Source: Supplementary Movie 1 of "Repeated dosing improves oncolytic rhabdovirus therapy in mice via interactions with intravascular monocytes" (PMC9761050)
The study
The authors inject vesicular stomatitis virus (VSV∆M51, an attenuated oncolytic strain) intravenously, once or twice 48 h apart, into mice with tumours under the skin of the flank. They use intravital microscopy to follow the virus and host cells in the tumour of anaesthetised mice.

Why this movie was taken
It shows labelled virus given as a first dose, with no earlier virus treatment. The tumours are CT-26 LacZ colon carcinoma in BALB/c mice, exposed by a skin flap. Blue: VSV labelled with Alexa Fluor 647. Green: Ly6G antibody (neutrophils). Gray: vessels (FITC-albumin). Red: CD31 (endothelium) in part 1, tumour cells in part 2. The file opens with a text card, and the two parts are shown one after the other. A clock is printed at top right and reads 00:39:45 in the last frame, where the scale bar is 25 µm. The frame interval is not stated.

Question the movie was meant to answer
Where in the tumour is the virus seen after a first intravenous dose, and which labelled structures or cells, if any, does it associate with over time?

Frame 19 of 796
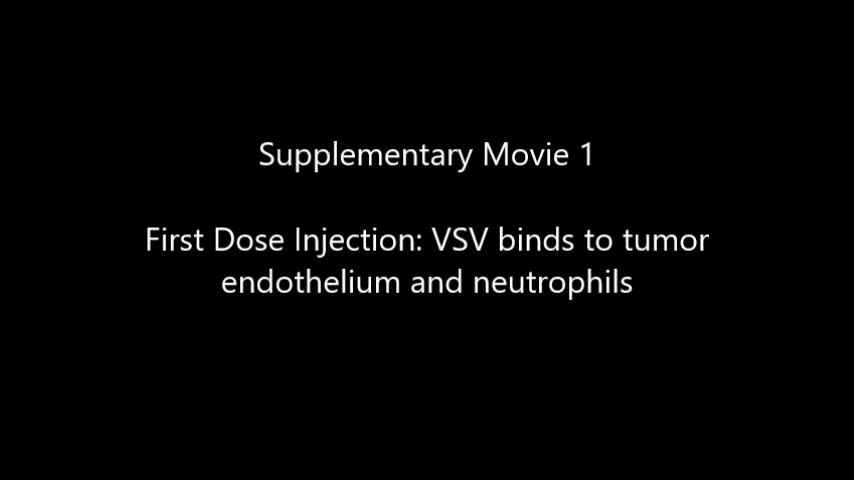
The system is a living CT-26 colon carcinoma under the skin of a BALB/c mouse, still fed by its own circulation, and the question is how far a virus injected into the blood gets into it. CD31-bearing endothelial cells line the tumour vessels, which in tumours generally are tortuous, unevenly perfused and leaky; FITC-albumin fills the plasma, and Ly6G marks neutrophils, which patrol, adhere and can engulf particles. A VSV particle is bullet-shaped, under 200 nm long, and its G protein binds LDL-receptor family members found on many cell types. The ∆M51 change stops its matrix protein from suppressing host interferon responses, so productive infection favours tumour cells with weak antiviral defences.

To reach those cells, virus must stay in flow long enough, stick to or cross the endothelium, and escape phagocytes. With no earlier dose, the mouse should lack VSV-induced antibodies, though natural antibody and complement could still act. Alexa 647 tracks the injected particles, not replication, and could outlast an intact virion.

No tissue is visible yet, so the system's state is unknown. The opening card says VSV binds tumour endothelium and neutrophils; that is the authors' conclusion, to be tested against persistent virus signal on CD31 or Ly6G.

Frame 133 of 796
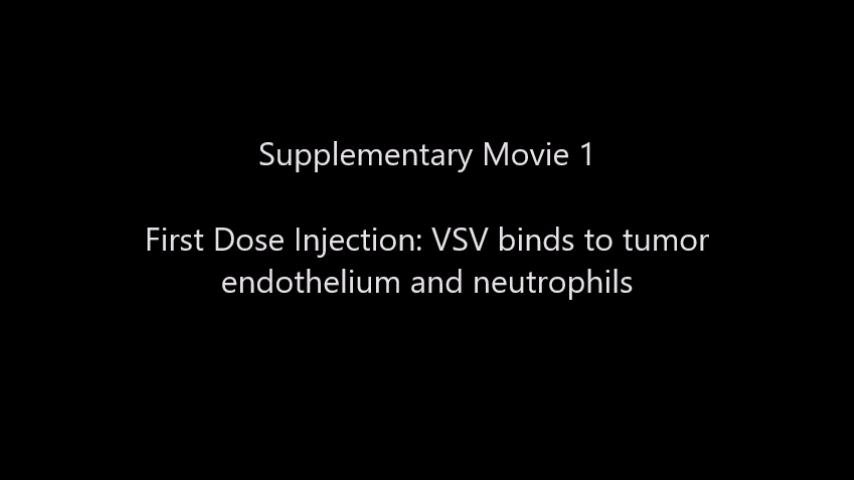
The tumour, its vessels and the injected virus are still out of view: only the authors' title card has been shown, now beginning to fade, so this stretch says nothing about VSV, endothelium or neutrophils, and no experimental time can be assigned to it.

When tissue appears, the biology to separate is this. Virus carried in plasma should move with flow and share the FITC-albumin space, whereas virus held by endothelial cells should stay put along CD31-bearing walls. Virus on a neutrophil should travel with that Ly6G-positive cell, or stop where it stops. Even lasting overlap would not by itself distinguish particles bound at the surface from particles taken up, nor show that either cell type is infected.

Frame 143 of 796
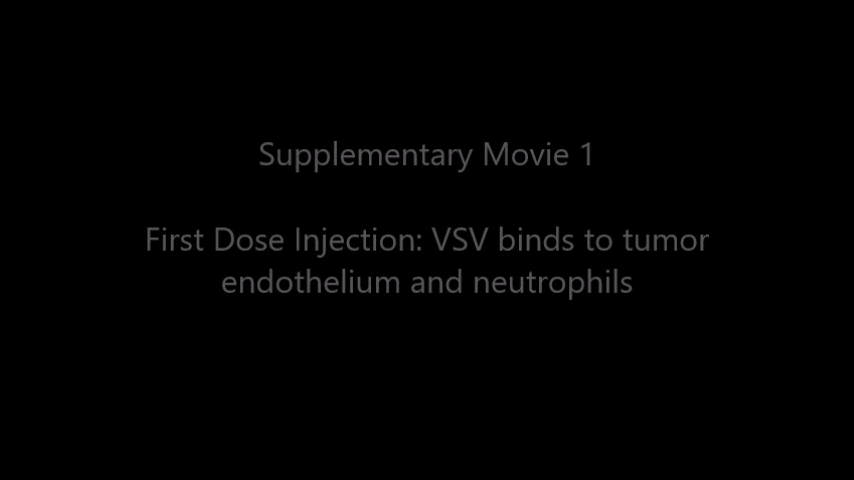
The tumour and the injected virus remain unseen: only the title card is fading, so nothing about VSV, endothelial cells or neutrophils can be read from this interval, and the fade carries no biological time.

One point will matter once tissue appears. In blood vessels generally, adherent neutrophils sit directly against the endothelium, so virus on a neutrophil and virus on the vessel wall beneath it can look alike at this resolution. The clearest evidence for endothelial binding would be virus that stays fixed on CD31-bearing wall where no Ly6G-positive cell is present; the clearest for neutrophil binding would be virus that moves with a crawling cell. The first clocked frame will also matter, because virus already on the wall by then would mean that capture preceded the recording, while virus accumulating afterwards would show it in progress.

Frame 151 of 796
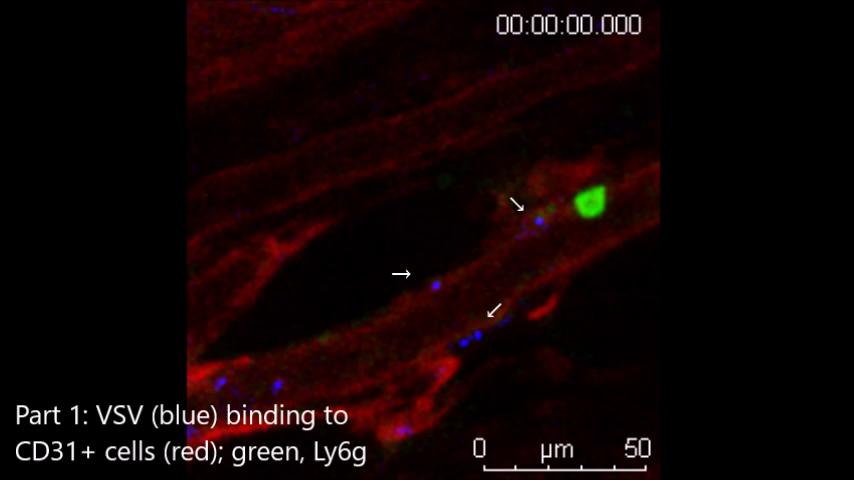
VSV has already reached the tumour vessels at clock zero, and much of it sits at or beside the endothelium. CD31-bearing cells outline several roughly parallel vessels. Along the clearest one, about 15 µm wide, compact virus spots line both walls, three sites of them marked by the authors' arrows. Most have no Ly6G-positive cell touching them, which favours capture by the wall, probably through G protein binding to LDL-receptor family members (PMC5847621) or charged glycans. The upper and middle spots lie about 1 µm outside the brightest CD31 line, near the limit of resolution. The lower pair lies about 2 µm outside it, where CD31 has fallen by half or more, so a perivascular cell or the outer face of the endothelium could hold it. Other spots fall within the vessel outline and could be in flow or on wall above or below the focal plane; one frame cannot tell.

A spot about 2 µm wide is far larger than one virion, so it may be a cluster or a blurred small group. The single bright neutrophil, about 10 µm across and rounded at the vessel edge, carries no obvious virus. Some capture preceded the recording, though clock zero need not be injection time.

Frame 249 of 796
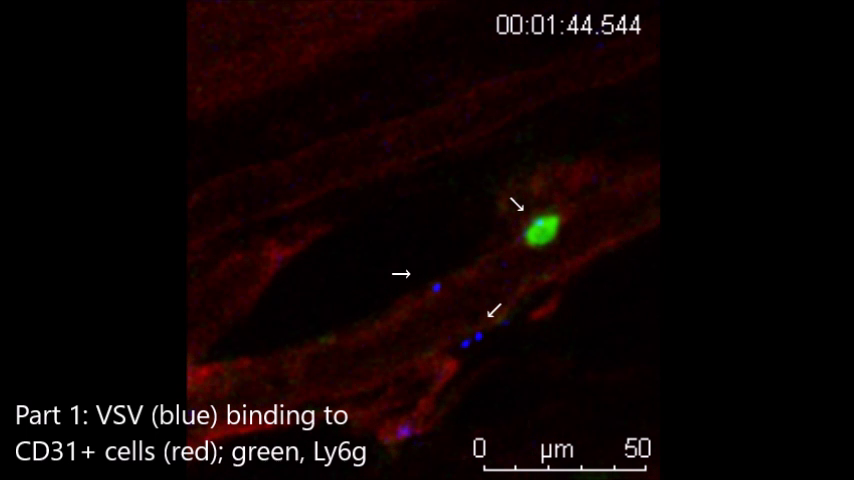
VSV separates into two pools: some stays anchored at the vessel wall while some passes through. The wall spot at the middle arrow and the pair at the lower arrow hold position and brightness for 104 s with no Ly6G-positive cell on them. This strengthens the case for endothelial binding at the middle spot; the lower pair is just as stable, but its place slightly outside the CD31 line leaves a perivascular holder possible. Spots inside the vessel outline, including a group beside the middle arrow near 53 s, come and go, so they were probably carried by blood. A lobed, cell-sized virus cluster without Ly6G in the neighbouring vessel at 23 s suggests that some travels on unlabelled cells or platelets.

The neutrophil crawls about 17 µm along the wall, slowly for the first half minute and then faster, trailing a tapered rear like a uropod. It reaches the upper arrowed virus spot, which barely moves, so the cell met virus already held there. Overlap could mean contact, engulfment or passage over it; virus leaving with the cell would indicate pickup.

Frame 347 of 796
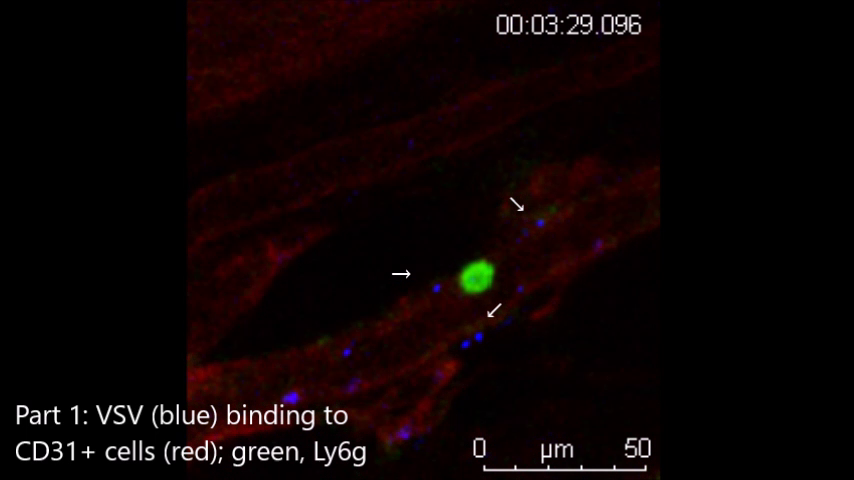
VSV held at the upper arrowed site stays on the vessel wall when the neutrophil leaves. The spot that overlapped the cell emerges behind it in the same place and nearly as bright, with fainter spots nearby, so this contact was passage over wall-held virus with no visible pickup. One possible reason is that the virus is inside the endothelium or on its outer face, out of the neutrophil's reach. The middle spot and the lower pair have now held position for 209 s, which supports firm retention at the wall; whether the lower pair is on endothelium remains unresolved.

The neutrophil travels about 25 µm along the vessel: roughly 10 µm/min at first while elongated, then about 10 µm in the last 17 s as it rounds up. It may be loosening its adhesion and starting to roll or slip. Another Ly6G-positive cell flashes through a neighbouring vessel at about 2:00; if its two sightings are one cell, it covered about 45 µm in 2 s, in the direction in which the crawling neutrophil moves, so that neutrophil is probably heading downstream if the parallel vessels share a flow direction.

Blood still delivers virus: brief streaks and spots appear and vanish. New spots farther along the main vessel may be fresh captures or passing virus.

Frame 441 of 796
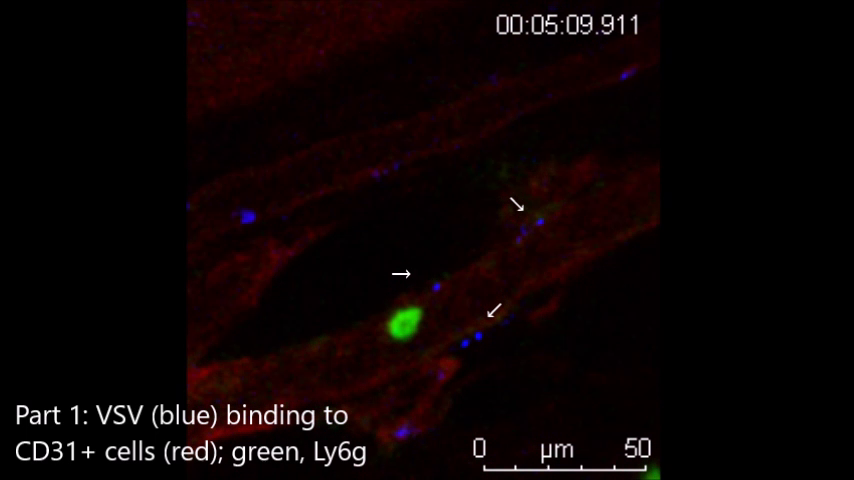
The vessel wall keeps its hold on VSV while a neutrophil crawls across a second capture site. The cell reaches the middle arrowed spot, overlaps it from about 3:46 to 4:18, and leaves it in the same place and as bright as before by 4:35, again with no visible pickup. Virus that is tightly bound, already inside the endothelium or on its outer face would all behave this way. The lower pair also stays fixed, now for 310 s, although no neutrophil crosses it and it may lie just outside the vessel.

The neutrophil covers about 9 µm in the first 17 s, then slows to roughly 12 µm/min as it regains a tapered shape. This weakens my suggestion that it was loosening its adhesion; it is probably still crawling by integrins. Other Ly6G-positive cells race by in the neighbouring vessels at 4:16 and 4:40, each caught only once, so most passing neutrophils do not adhere here.

The spots farther along the main vessel are gone, so they were passing or only briefly held. In the neighbouring vessel, short-lived virus clusters include a ring of dots about 8 µm across without Ly6G, possibly virus on another type of blood cell.

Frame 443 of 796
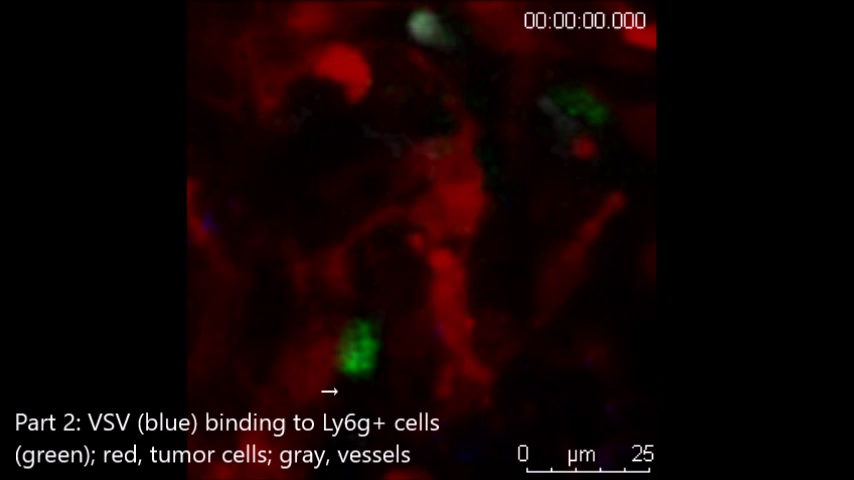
The view moves to a different part of the tumour, and the clock restarts, so this is not a continuation of the vessel sequence. Here neutrophils sit among tumour cells, some rounded, others drawn out into long processes. The neutrophil beside the arrow, about 8 by 12 µm, has patchy Ly6G and touches or lies close to a tumour cell. No albumin-filled vessel is evident around it, so it may have left the circulation, although vessel signal is sparse everywhere and a poorly perfused or out-of-focus capillary could be missed. Another Ly6G-positive cell lies against weak albumin signal, and a third overlaps a compact albumin-bright body, perhaps a vessel fragment or a cell that took up albumin.

VSV is scarce: faint spots lie near tumour cells, but none is clear on the arrowed neutrophil. Any virus it carries later must therefore be acquired, or come into focus, during this part. The endothelial capture seen earlier still stands.

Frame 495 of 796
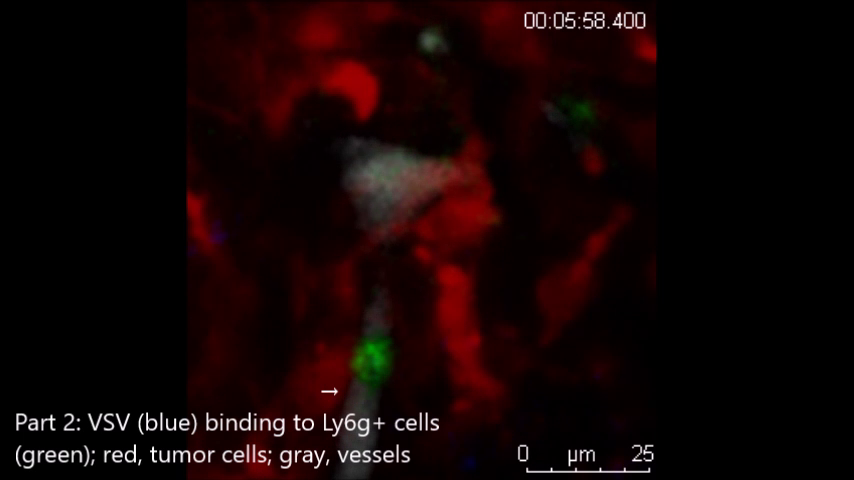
The arrowed neutrophil is lodged in a tumour capillary, which corrects my suggestion that it had left the circulation. FITC-albumin appears first in a broad space beside a tumour cell, at 0:31–0:41, then in the capillary leading from it to the neutrophil at 0:51, and by 1:12 also beyond the neutrophil, outlining a channel about 5–6 µm wide. The surrounding tumour cells stay equally sharp, so this is more likely tracer arriving, from a new injection or restored perfusion, than a change of focus.

The neutrophil, about 8 by 10 µm, spans the channel. It lengthens at first, then rounds up, and its small net shift matches that of the tissue, so it is arrested, by adhesion, tight fit or both. The order of filling does not prove flow past it, since the far side could fill by another route.

The broad space fills more evenly away from the tumour cell; it could be a dilated vessel or contained leakage. VSV remains sparse, with none clear on the arrowed neutrophil after nearly 6 min.

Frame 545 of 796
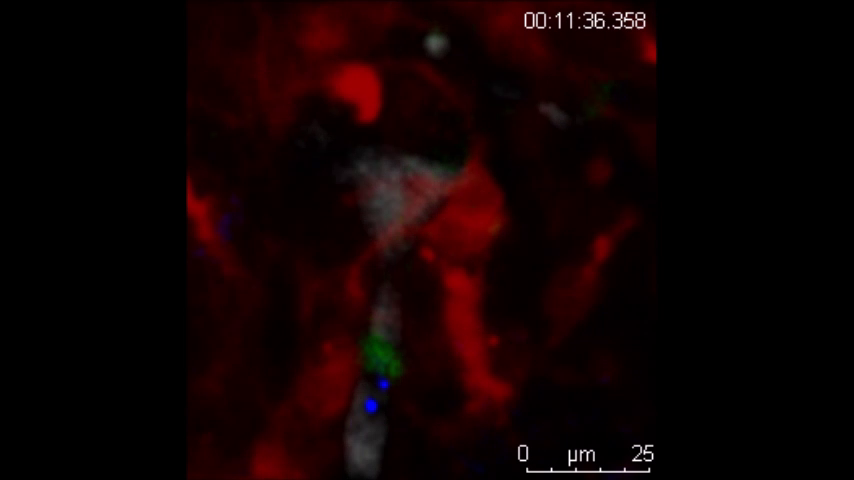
VSV now reaches the arrowed neutrophil in its capillary, and contact starts only after several minutes with no clear virus there. At 8:01 a compact spot lies just beyond the faint main Ly6G body. By 8:52 a spot, perhaps the same one, touches the side of the elongated cell. It then stays within about 2 µm, while the Ly6G body draws back about 6 µm by 10:45 and partly returns by 11:36, leaving the spot at or just beyond its end.

Persistent contact fits neutrophil binding, but the unequal movement also fits virus held on the capillary wall; engulfment is not shown. A second spot arrives by 11:36, and both lie in a gap in the albumin column. That gap probably holds a Ly6G-poor part of the neutrophil or an unlabelled blood cell or platelet clump, which could be the real carrier.

The neutrophil is less firmly arrested than I suggested: it remains lodged locally but stretches, retracts and shifts. Another virus spot farther along the capillary at 8:52 is gone by 9:43, so virus delivery continues.

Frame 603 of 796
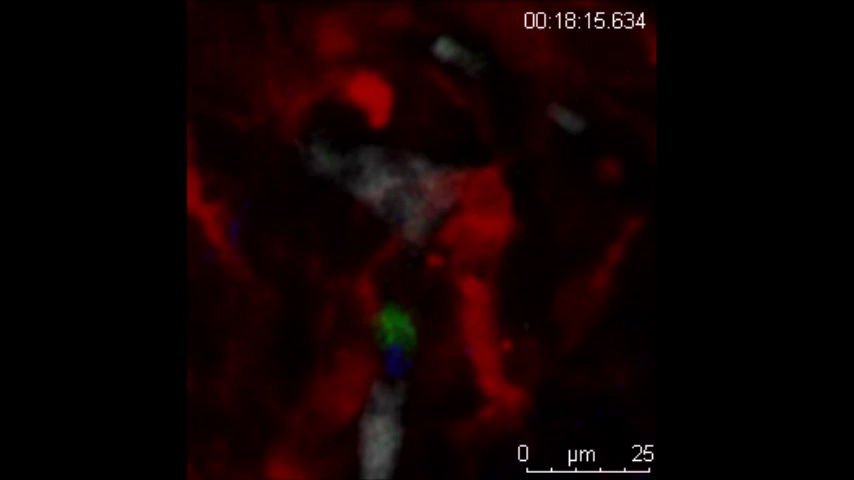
The neutrophil starts to move along its capillary toward the broad albumin-filled space, and the virus goes with it. From 11:36 to 15:11 it stays put while two virus spots at its end come together and shift around each other. By 18:16 the Ly6G body and the virus have both advanced about 6 µm relative to the surrounding tumour cells, still in contact. This shared movement weakens my alternative that the virus was fixed to the capillary wall.

The start of movement coincides with a switch in the capillary. Albumin behind the cell drains away between about 12:00 and 15:01, returns by 15:32 and is brighter than before by 15:52; at 15:32 the albumin ahead nearly vanishes, and the Ly6G signal drops out for several tens of seconds. Tumour cells and virus stay bright, so general defocus is unlikely, though this stretch could have tilted out of the focal plane. A pressure change or a passing group of unlabelled blood cells could have shifted the column and helped push the neutrophil on.

The virus trails, in a zone that excludes albumin, so it probably sits on or in a Ly6G-poor rear of the neutrophil, perhaps swept there by the cortical flow that carries bound particles rearward in crawling leukocytes. An attached platelet or other unlabelled cell remains possible. The virus breaks into several spots by 16:13, then becomes a dim patch about 5 µm wide, compatible with internalisation but also with defocus.

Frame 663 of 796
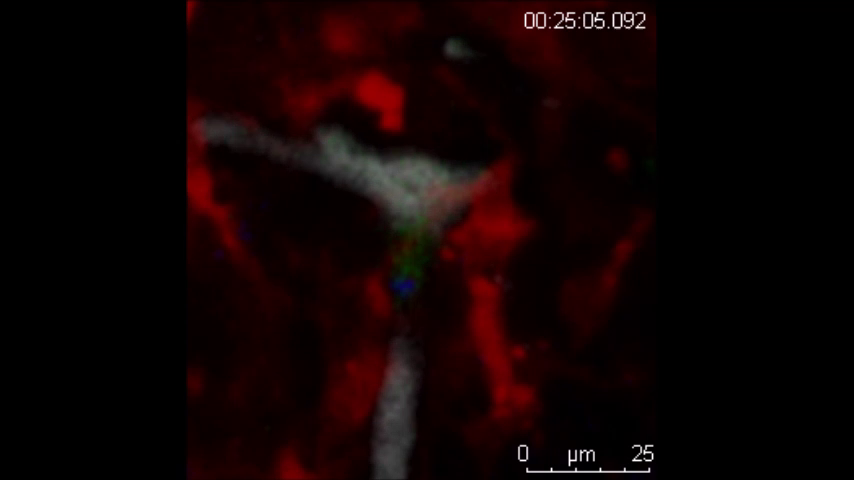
The neutrophil and VSV move along the capillary to a vessel junction, but in turn rather than in step. Between 18:16 and 22:42 the virus advances about 12 µm relative to the tumour cells, from the rear through the Ly6G-positive body to near its front, while the body gains only about 4 µm. The neutrophil then lengthens and moves about 9 µm, near 4 µm/min, until its front meets the junction's albumin. The virus gains only about 3 µm in that time and is again at the rear by 25:05. Virus fixed to the capillary wall cannot explain the first stage. The overlap weakens my idea of a trailing platelet or other cell as carrier, and fits virus carried on a mobile surface or in a phagosome. Virus signal is very faint around 21:10, so the same cargo is inferred, and uptake remains unproven.

Meanwhile a compact, bright Ly6G-positive body about 4 µm wide comes up the capillary behind the cell at 20:39–20:59, and a similar body is in the junction at 21:20. It probably slipped past the lodged neutrophil, as a second cell partly in focus or a cell fragment, although a bright focus at the cell's front at 21:10 leaves merging or a mix-up possible. Passage would mean the lodged cell does not fully seal the capillary and that flow runs toward the junction.

By 21:40 albumin fills a side branch more than 20 µm long, so the broad space is probably a perfused vessel junction rather than leakage. As the neutrophil speeds up, an albumin-poor gap of about 9 µm opens behind it, perhaps a narrowed capillary segment or unlabelled blood cells.

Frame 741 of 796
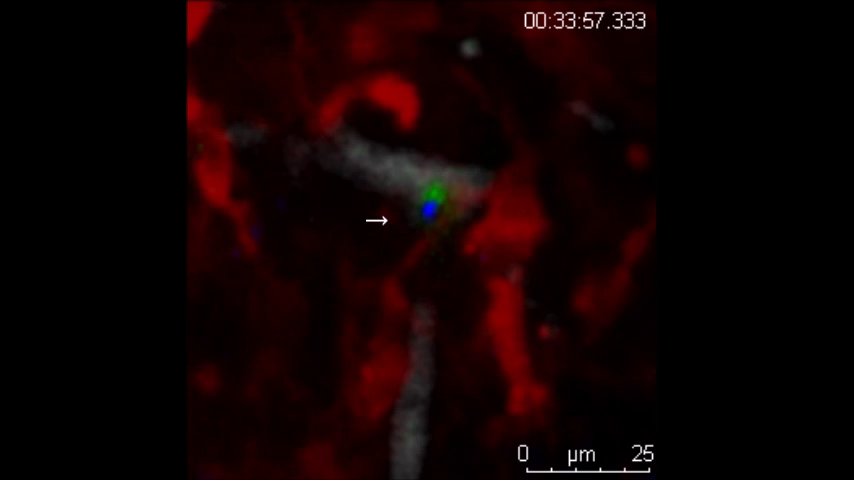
The neutrophil squeezes out of its capillary into the larger vessel at the junction, and VSV goes with it. The Ly6G body and trailing virus advance roughly 13–16 µm, fastest in the first 90 s (about 3 µm/min for the virus) and then more slowly. The Ly6G body leads, covering most of its distance by about 27:00, and the virus catches up behind it. The cell rounds up within the junction's albumin, while faint Ly6G remains in the capillary until about 30:53, probably a rear still being pulled out. By 33:57 the Ly6G signal is compact, from contraction or because part of the cell left focus.

The virus fades almost to background around 27:59, where it passes a thin tumour-cell process, then brightens at the rear of the cell as a compact spot. Its positions before and after agree to within about 2 µm and continue the same path, so it is probably the same cargo, gathered at the uropod or in a phagosome, even though the gap prevents unbroken tracking. Uptake is still unproven.

The capillary stretch the cell vacated does not refill with albumin: about 15 µm stays dark, crossed by the same thin process. This segment may be compressed or plugged by unlabelled blood cells, though albumin also dims elsewhere.

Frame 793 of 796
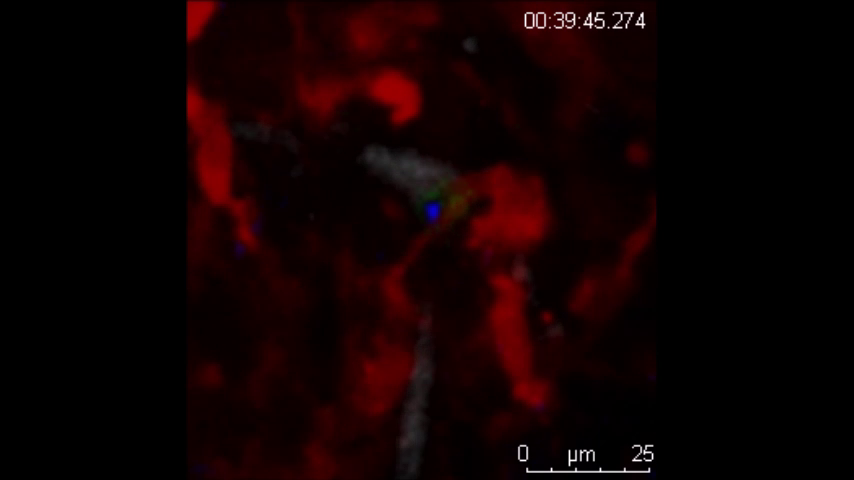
The neutrophil halts at the vessel junction and keeps contact with its VSV cargo. The compact virus spot, about 3 µm across, shifts by only about 1 µm in nearly 6 min, while the bright Ly6G focus beside it fades to a small fraction of its signal. A faint, patchy Ly6G zone that already lay between that focus and the neighbouring tumour cell persists, so the cell has not clearly spread: its bright part has dimmed or left focus, leaving a body about 10 µm wide. The virus dims much less, so it is probably held at a part of the cell that stays in the focal plane, at the uropod or in a phagosome. Loss of surface Ly6G or bleaching could also contribute. Overlap with the tumour-cell signal does not show that the neutrophil has left the vessel or handed over virus, and the virus could now also touch the wall.

Albumin retreats from the junction's tumour-cell side and thins in the capillary, suggesting falling perfusion or tracer clearance, though focus may contribute.

Across the movie, first-dose VSV stays at vessel walls and accompanies a neutrophil for about 30 min, with two spells when the virus was too faint to follow surely; neither infection nor engulfment is demonstrated.

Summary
Blood carries injected VSV into the tumour, where vessel walls hold some particles and at least one neutrophil carries others. In part 1, virus already lies along CD31-bearing vessel walls at clock zero, so capture began before recording. Marked wall spots hold position for up to 310 s while other virus appears and vanishes, probably in flow, some of it in cell-sized rings without Ly6G. A neutrophil crawls over two wall deposits, the second at about 3:46–4:18, and leaves both behind, little changed in brightness.

Part 2 is a separate site with its own clock. FITC-albumin fills a junction and then a capillary by 1:12, showing that the arrowed neutrophil is intravascular. No virus is clear on it until about 8:01–8:52. Soon after 15:11, as albumin shifts in the capillary, cell and virus begin advancing together. Around 21:00 another Ly6G-bright body probably slips past toward the junction, where albumin then fills a side branch. By 25:05 cell and virus near the junction, and by 33:57 the cell has squeezed into it. At 39:45 compact virus still touches a faint Ly6G zone. Tumour cells stay largely in place, with no visible handover of virus.

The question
After a first dose, VSV is seen mainly in and along tumour vessels, at CD31-bearing walls and with a Ly6G-positive neutrophil. The movie answers this partly. Retention at the vessel wall is well supported: frames 151–441 show fixed spots with no neutrophil on them for most of that time. Endothelium is the likely holder of the upper and middle spots, which lie within about 1 µm of the CD31 line; the lower pair lies about 2 µm outside it, so another cell there is not excluded. Neutrophil association is also well supported, but in one cell: frames 545–793 include most of about 31 min of contact, with shared travel in frames 603–741, and with virus too faint to follow surely near 21:10 and 27:59. Faint virus also lies near tumour cells, but binding there is not established. Surface binding versus uptake, infection, the proportion of virus on each cell type and how typical these sites are remain unanswered.

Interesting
1. Wall-held virus survives neutrophil passage at two sites. Endothelial cells may bind it tightly, have internalised it or hold it on their outer face, as its slight outward offset from CD31 hints, or it may carry too little opsonin for neutrophil capture. Confidence is high that those spots stayed, low about why. Acid-sensitive virus dye, electron microscopy with a luminal marker, and LDL-receptor or complement blockade would help.

2. Virus on the neutrophil moves from rear to front (18:16–22:42), after which the cell lengthens past it and it is at the rear again by 25:05; several spots become one compact focus about 3 µm across by 39:45. This could be surface capping at the uropod or phagosome movement. Confidence is moderate, given focus changes and the two faint spells. Faster volumetric imaging with surface quenching and a phagosome marker could distinguish them.

3. Albumin filling alternates ahead of and behind the lodged neutrophil near 15:00–16:00, just as it starts to move, and the stretch it later vacates stays dark. Partial plugging, compression or a pressure change may govern both cell movement and virus delivery. Confidence is moderate for the altered filling, low for cause. Labelled red cells, flow beads and neutrophil depletion, with repeated vessel-volume imaging, could test it.

4. Cell-sized virus rings without Ly6G pass in part 1 (0:23, 4:40, 4:53). The authors' second-dose movie shows similar virus patterns on Ly6C- or CD169-positive monocytes, so a monocyte carrier is a reasonable guess here, with low confidence because no monocyte marker was used. Adding one at first dose would test it.

